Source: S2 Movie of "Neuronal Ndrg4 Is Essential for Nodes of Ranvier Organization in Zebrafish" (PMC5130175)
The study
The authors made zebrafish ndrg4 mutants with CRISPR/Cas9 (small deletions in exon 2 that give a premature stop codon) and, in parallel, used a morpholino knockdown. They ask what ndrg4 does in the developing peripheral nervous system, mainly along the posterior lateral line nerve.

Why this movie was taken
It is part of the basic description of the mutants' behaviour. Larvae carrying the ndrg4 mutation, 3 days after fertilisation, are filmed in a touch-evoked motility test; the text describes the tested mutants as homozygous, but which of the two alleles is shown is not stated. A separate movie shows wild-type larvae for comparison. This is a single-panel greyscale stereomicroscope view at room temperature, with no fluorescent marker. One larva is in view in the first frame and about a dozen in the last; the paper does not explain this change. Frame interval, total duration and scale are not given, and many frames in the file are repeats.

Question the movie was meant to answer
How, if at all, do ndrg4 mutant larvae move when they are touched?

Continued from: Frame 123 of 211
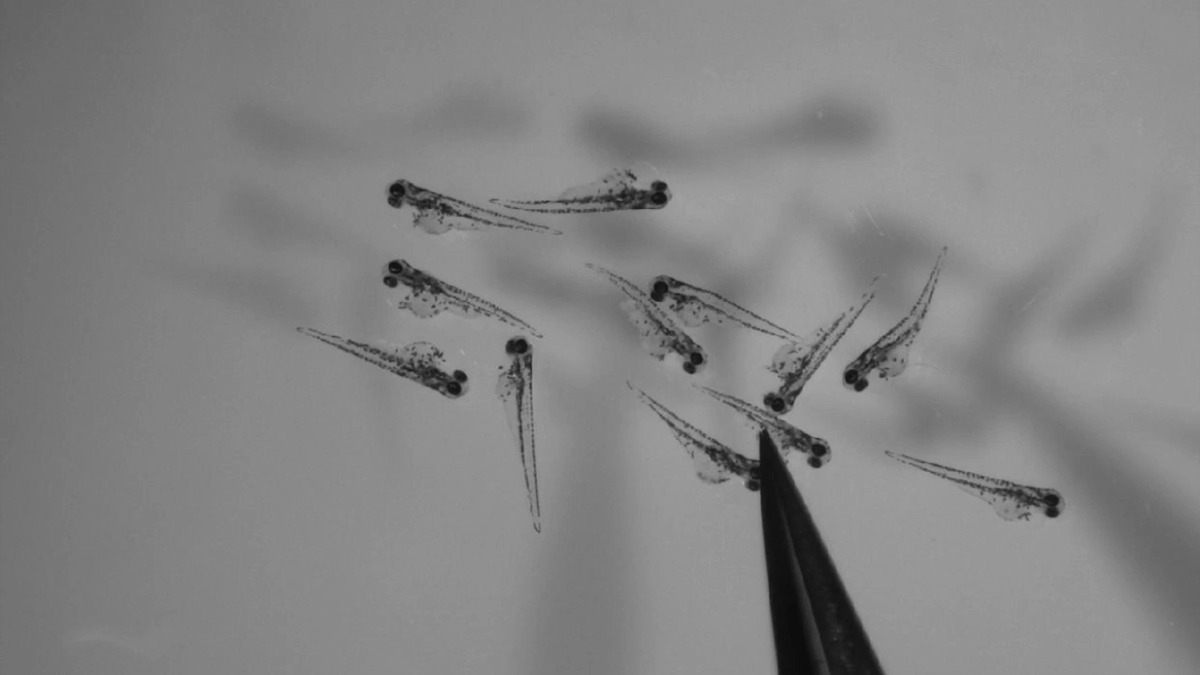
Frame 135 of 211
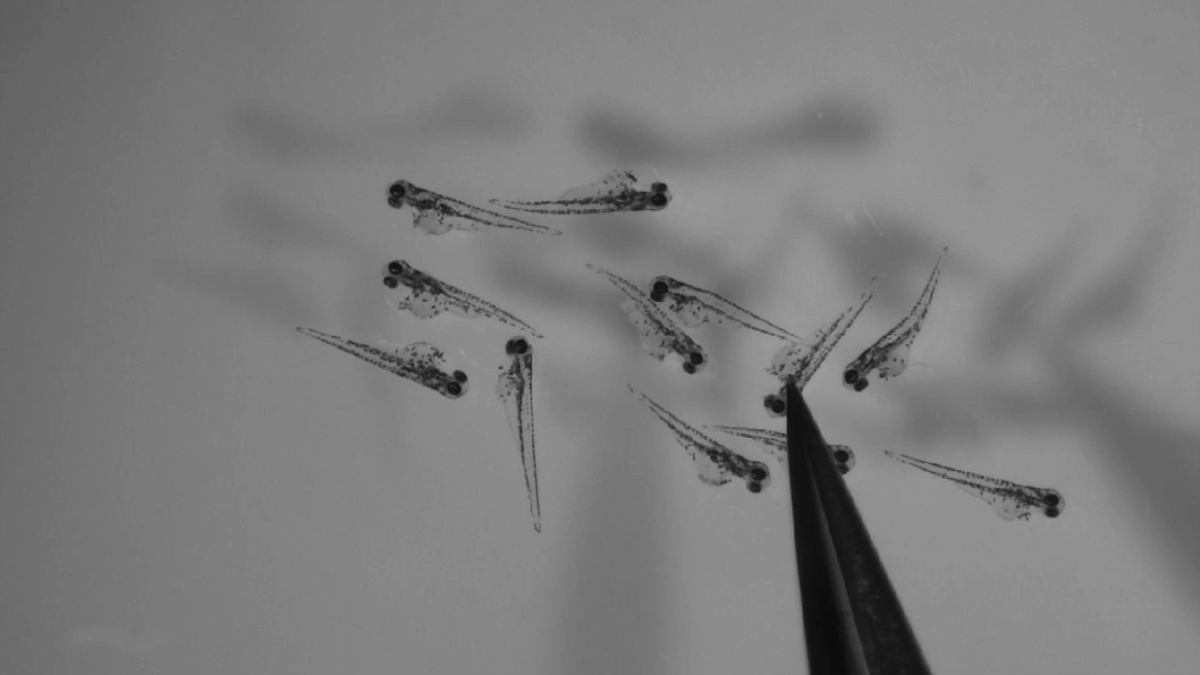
The third mutant has now moved, but it does not escape. Between frames 125 and 129 it shifts headward by roughly a fifth of a body length and its tail swings to a new angle. It then holds that position through frame 135, partly beneath the probe shaft. The tip's net movement is small and roughly opposite to the tail's swing, so a simple push explains this less neatly than before. The probe may have slipped across the body, or one brief weak contraction may have helped; the bend itself is not captured. Either way, no sustained left-right swimming follows.

The second larva, now clear of the shaft, has barely shifted. By frame 135 the tip overlaps a fourth larva just behind its head, near the trigeminal/Rohon-Beard border, but that animal stays straight, so contact is unproven. The curved-tail neighbour swings its tail and returns around a fixed head, most simply explained by stirred water, though weak muscle activity is possible.

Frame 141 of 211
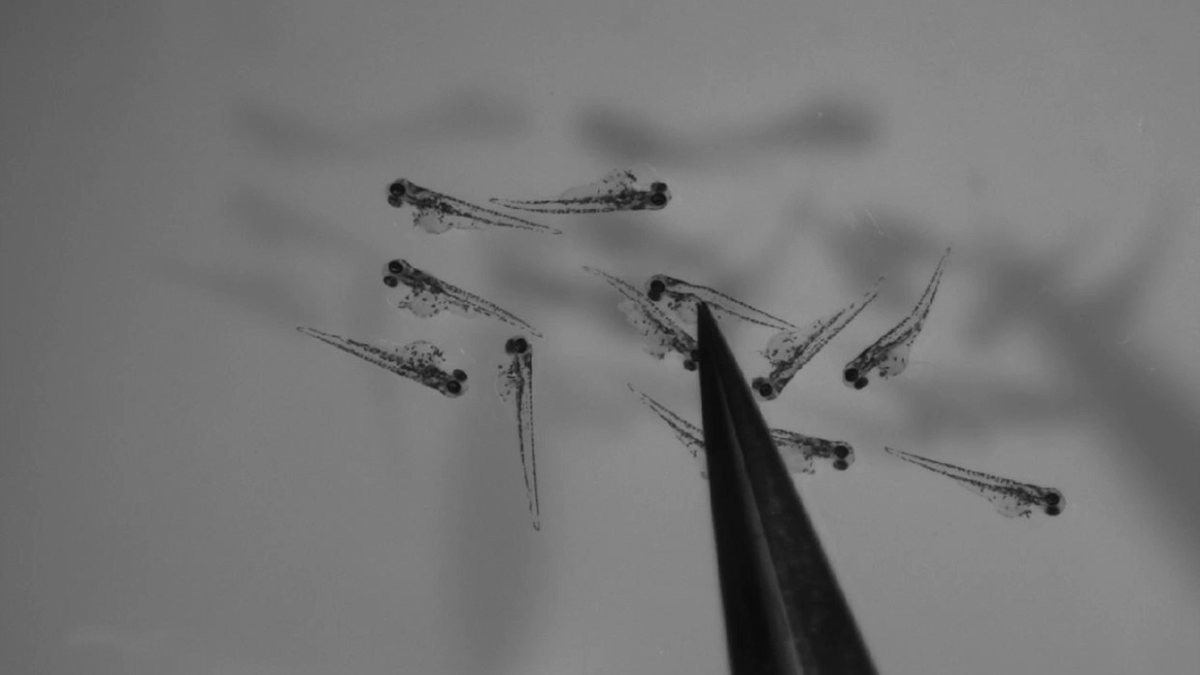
The fourth mutant has been touched or dragged behind the head, and it still does not escape. Between frames 136 and 141 its head shifts by about a tenth of a body length, partly in the direction the probe sweeps, while the tail tip barely moves and the trunk stays straight. That makes contact likelier than at frame 135. A body pulled along near its front would move this way, whereas a swim should have carried the fish clear. The step falls between recorded positions, so a brief twitch could be missed.

The tip now overlaps a fifth larva at the yolk and front trunk, and the shaft crosses the head of a sixth. The fifth tilts its tail slightly and the sixth shifts by a hair, without a C-bend, so light contact or stirred water explains both; contact is unproven. The third larva has not swum on, so its earlier displacement did not start a swimming bout. The weak response now looks shared among the handled animals, whether the failure is sensory, central or muscular.

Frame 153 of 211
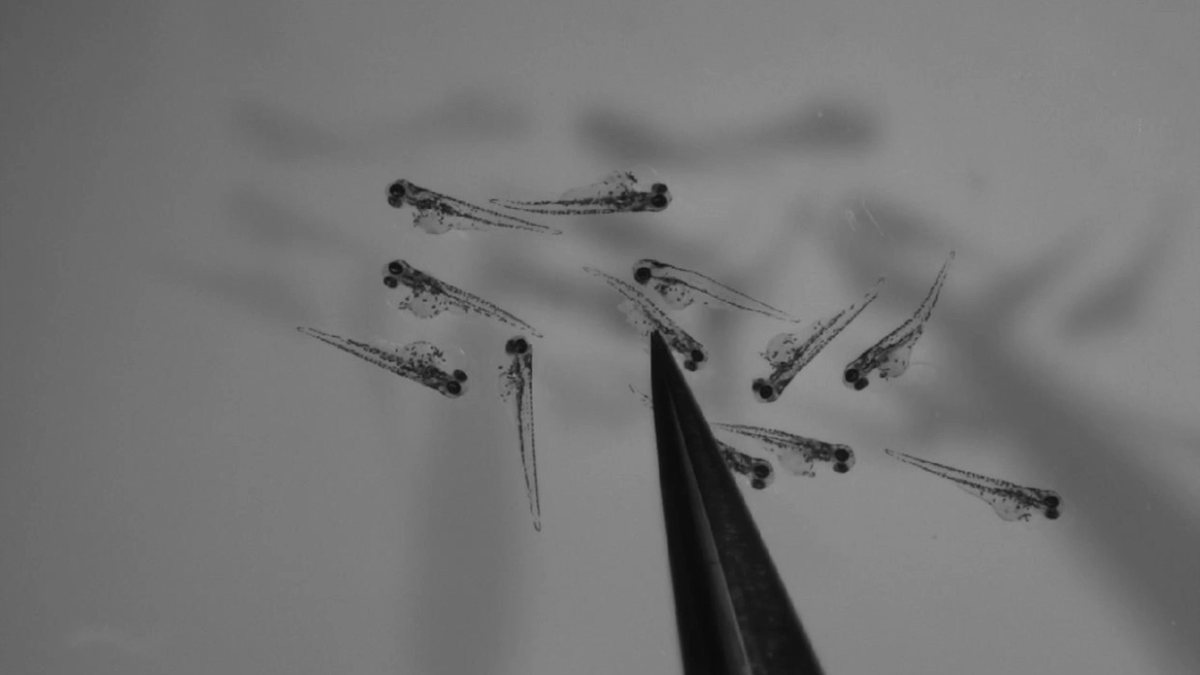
The fifth mutant is now tipped about its long axis, but it does not escape. Through frame 151 it only creeps slightly while the probe lies over its yolk. As the tip moves off by frame 153, its head shifts by roughly a tenth of a body length, its tail end barely moves, and a view with both eyes gives way to a flank view with one. Contact, unproven at frame 141, is now likely: an off-centre drag on the bulky yolk could roll the body this way. The head does not simply follow the probe, so a brief contraction is possible, yet no C-bend or swim follows.

The tip now overlaps the sixth larva's yolk, and its head and straight trunk stay almost in place. The second and third larvae, partly uncovered by the shaft, have not swum away. Earlier handling therefore has not started a delayed swim either. The shared lack of escape still cannot be assigned to sensory neurons, central circuit or muscle.

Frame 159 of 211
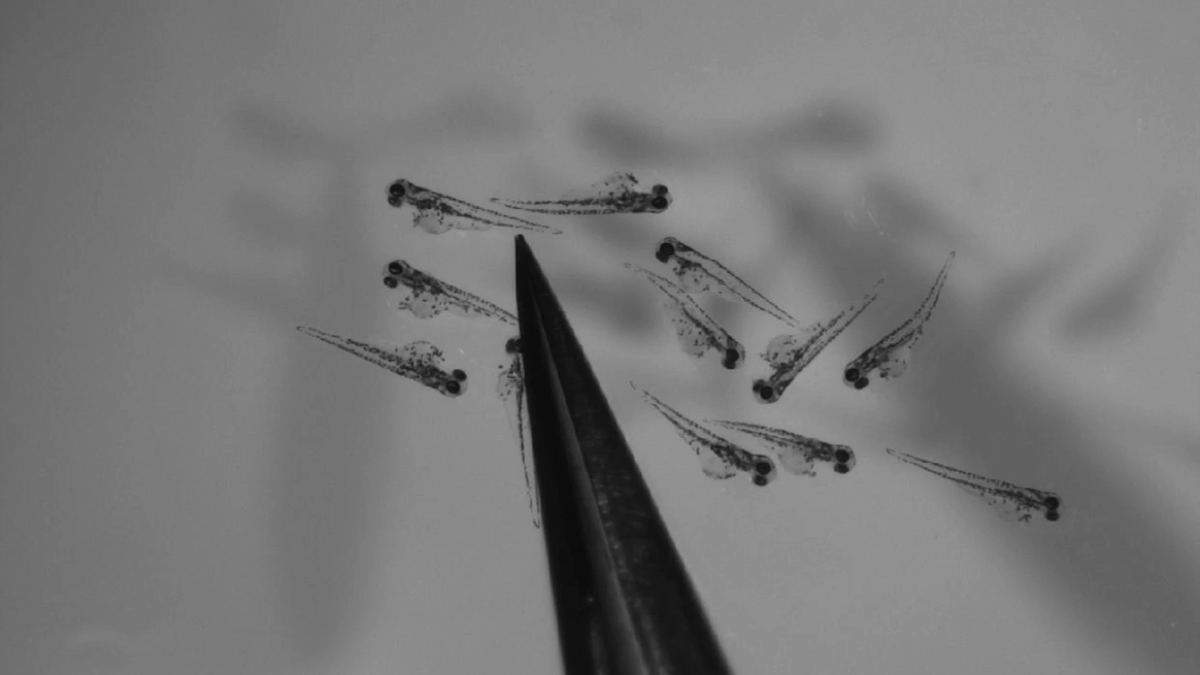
The sixth mutant is displaced after its yolk is touched, but again no swim follows. Between frames 154 and 159 its head and tail both shift by about a quarter of a body length, away from the belly side where the probe lay, while the trunk stays straight and its heading barely changes. A sideways push through the yolk would carry the whole body like this, whereas a C-bend would normally turn it. The probe ends up well clear on the same side, so it would have had to push first and then withdraw; the push falls in the gap, and a brief contraction is not excluded.

The fifth larva's head moves the same general way while its tail end stays anchored, so its neighbour or the water probably nudged it. The second and third larvae, now uncovered, have not swum away.

The probe now lies close to another mutant's tail and its shaft crosses the body of a second and the tail of a third. None visibly reacts, but contact is unproven. Passive yielding remains the common pattern, with the site of failure unresolved.

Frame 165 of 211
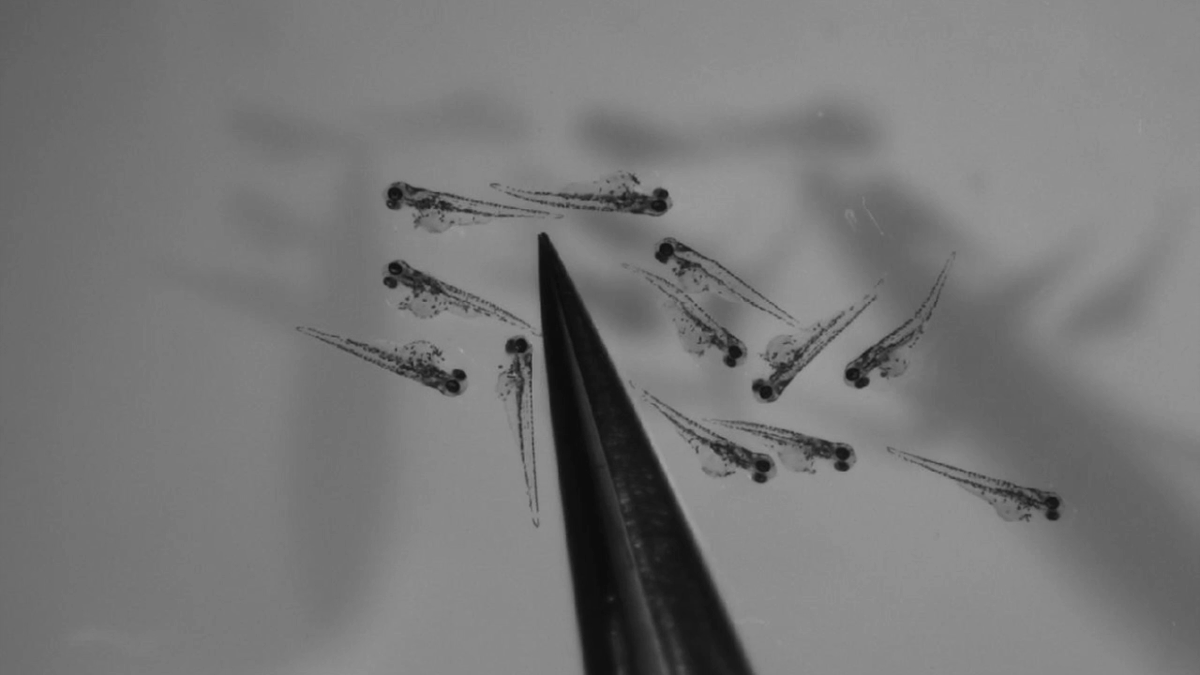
Two mutants near the probe tip move their tails, but neither starts an escape. Between frames 160 and 165 both tail ends swing by roughly a tenth of a body length in the same direction, away from the probe, while the heads and yolks stay almost fixed. The two fish face opposite ways and lie tilted toward their sides, so one tail moves roughly dorsally and the other ventrally. Left-right trunk contractions would not readily give that matched pattern. The probe, or the water it pushes, probably moved both slender tails while the bulky yolks acted as anchors; direct contact is unproven. The tilt also cuts the other way, because a weak left-right bend would lie partly along the line of sight and could be missed.

The larva whose body lay under the shaft is now uncovered in the same position, and the one with a covered tail has not left either. Neither has swum, but perhaps neither was pressed. The site of failure stays open.

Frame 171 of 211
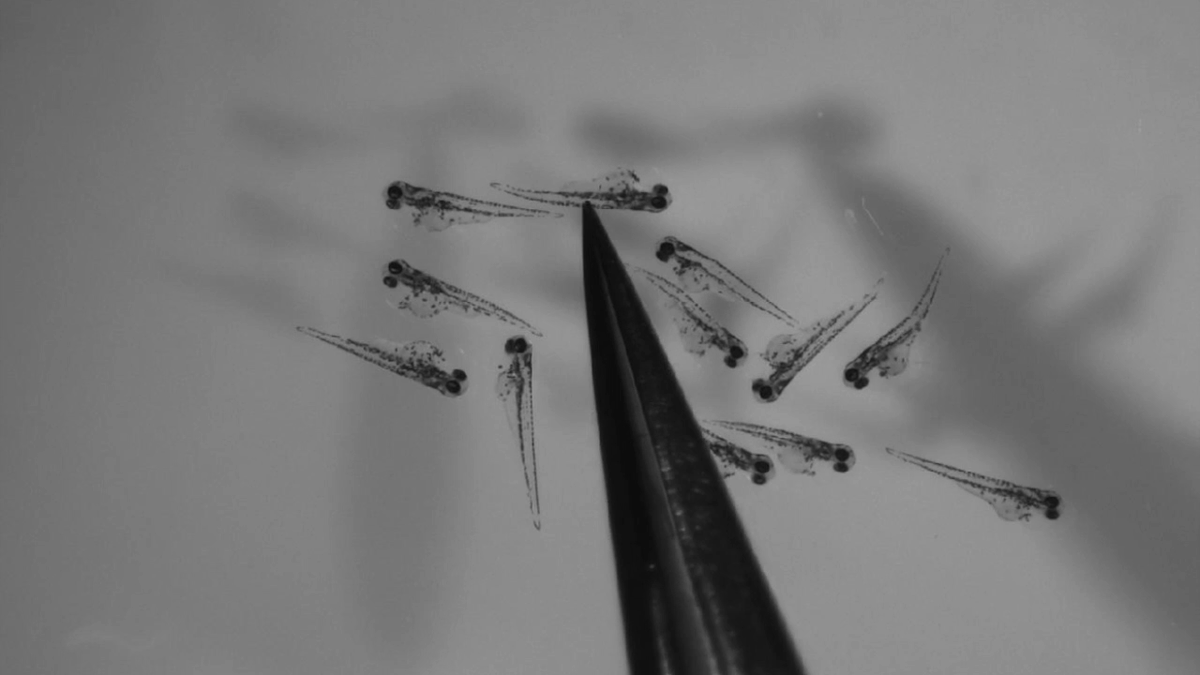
The mutant now closest to the probe still does not escape. This is one of the two whose tails swung before frame 165, and by frame 171 the tip meets the back edge of its trunk, just behind the yolk. Its head, yolk and tail tip hold their places and the trunk stays straight. If the skin is pressed, Rohon-Beard or early dorsal root ganglion endings are being tested at a new site, the dorsal trunk. With no displacement, contact is unproven and this is not yet a failed response.

The larva whose tail had been close to the shaft is now clear of it and has not swum away. Another has its tail and much of its trunk covered, but its visible head has not moved. The curved-tail neighbour shifts only its tail tip slightly around a fixed head, probably with stirred water. The group's stillness persists, but without a clear push this interval adds little about where the response fails.

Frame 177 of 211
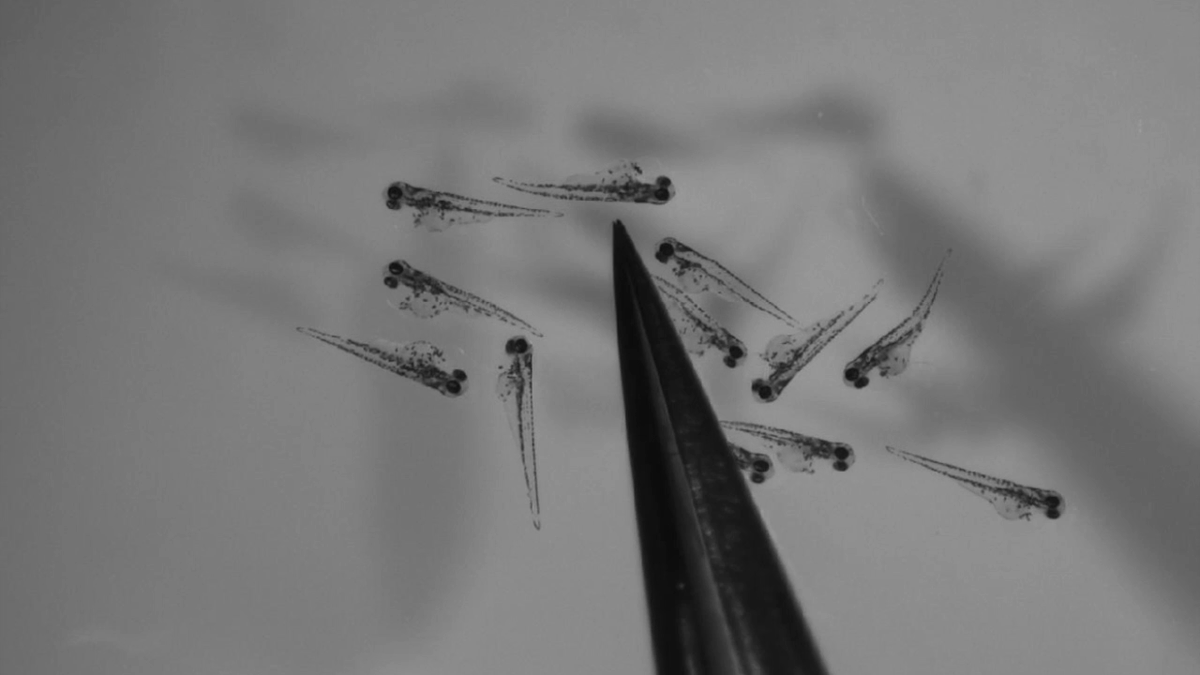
The mutant at the probe tip yields slightly but again does not escape. By frame 177 the tip has withdrawn, leaving clear water beside the trunk, and the whole fish has shifted by only a few percent of a body length, away from the side where the probe lay. Its head and tail move together and the trunk stays straight. Because the larva lies on its side, this shift is toward its belly, a direction that left-right muscle contraction would not readily produce. A light push on the dorsal trunk is the simplest explanation, so the contact left unproven at frame 171 now looks likelier, although stirred water could also move it this little.

As the probe sweeps aside, its shaft covers more of two other mutants' bodies and the tail end of a third, yet their visible heads stay in place. Whether their skin is pressed is unclear. The dorsal trunk probably joins tail and yolk as a site where touch fails to start swimming, without locating the failure.

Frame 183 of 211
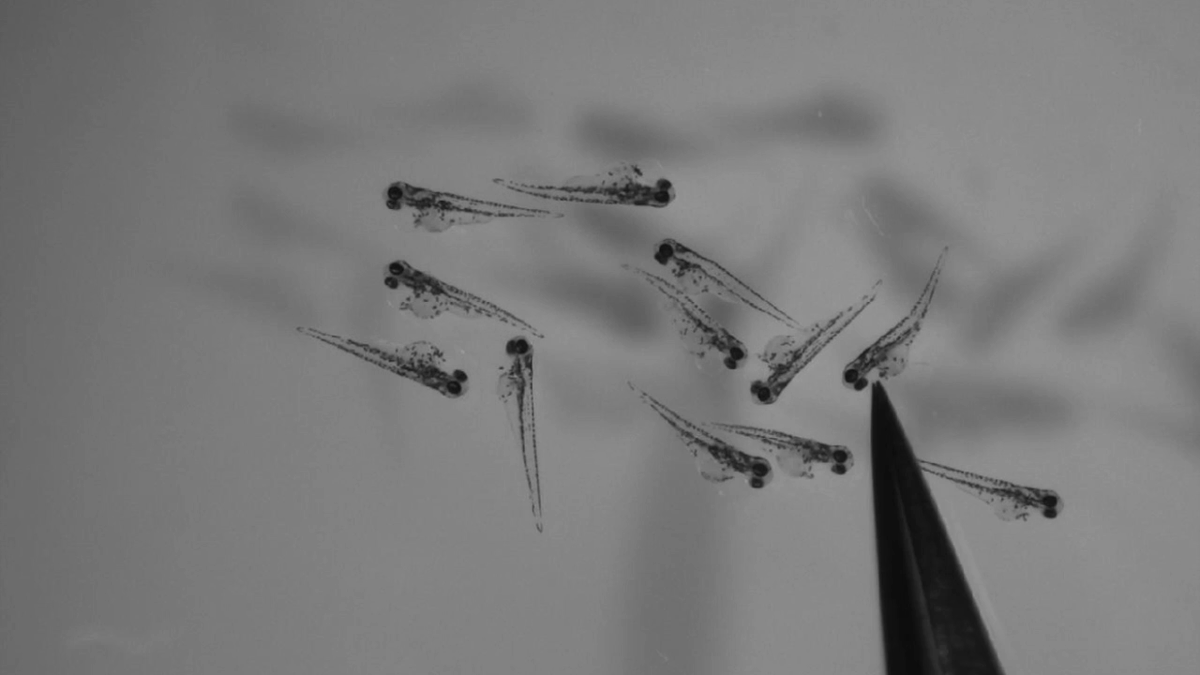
The curved-tail mutant is now the next to be tested, and it shows no escape as the probe reaches its head. By frame 183 the tip lies beside one eye, at the front of the yolk, where trigeminal endings probably supply much of the skin. Head and yolk keep their places and the tail tip shifts only marginally. The tail's curve was there before the probe came, so it is resting posture and not a C-bend. With no displacement, pressure on the skin is unproven and this is not yet a failed response.

The two mutants whose trunks lay under the shaft are uncovered in the same places, still straight, so neither swam off, though the shaft may have passed above them. The larva whose tail end is now crossed by the shaft also stays put. The positions before this step look like repeated frames, so they do not show prolonged tolerance, and a brief twitch could be missed. Firm pressure on the head would test whether trigeminal input also fails to start swimming.

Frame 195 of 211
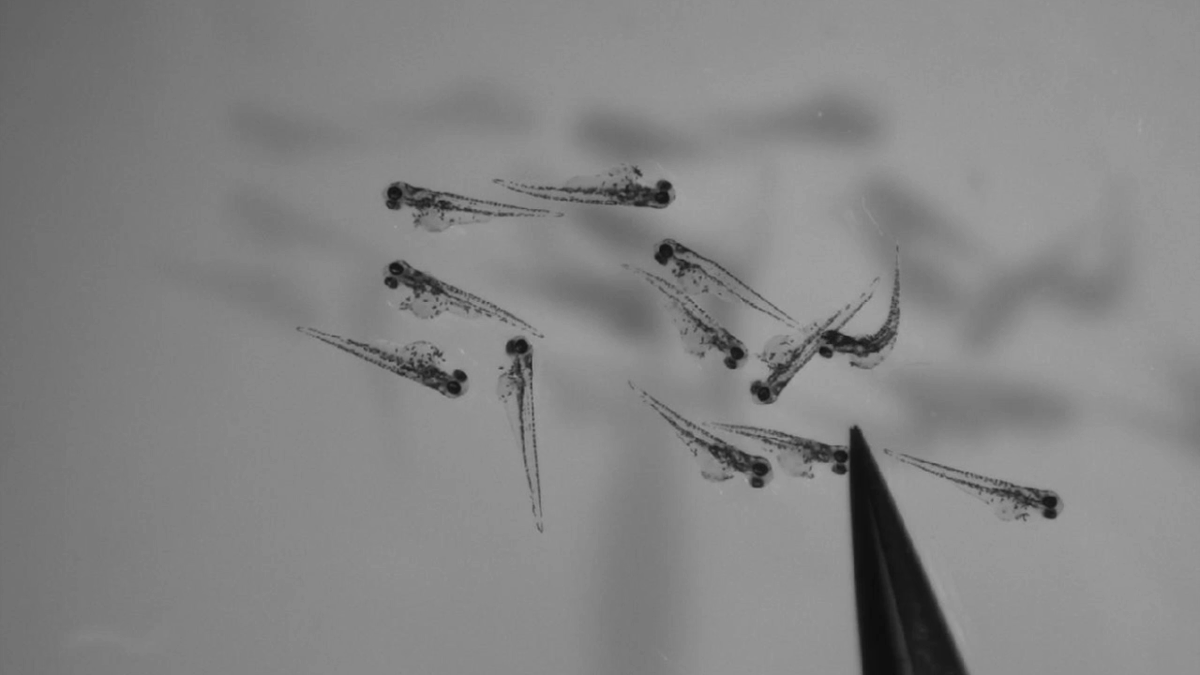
The curved-tail mutant now makes the strongest body bend so far, but it is not an escape and need not be active. By frame 189 it mostly gives way: the probe lies against the front of its yolk, and the head and yolk have shifted by roughly a seventh of a body length while the fish has rolled until one eye is hidden. Trigeminal or anterior trunk endings were therefore probably loaded. By frame 195 its head end has turned sharply and the old tail curve has deepened into a bend of roughly a right angle, although the probe has withdrawn.

Muscle contraction would explain a bend without the probe holding it, and would mean that some sensory-to-muscle transmission survives. But the yolk lies on the outside of the bend, so the body is folded partly toward its back, the way its tail already curved before the touch; contraction along one flank would not readily do this. The head has come up against its neighbour, and the onset is not captured, so a push followed by drag from the withdrawing probe could also have folded the body. Relaxation or left-right strokes would help decide.

The neighbour hardly moves, and other larvae stay put, including one whose head the probe now lies beside. The bend may be this animal's own response or only its resting curve exaggerated by handling.

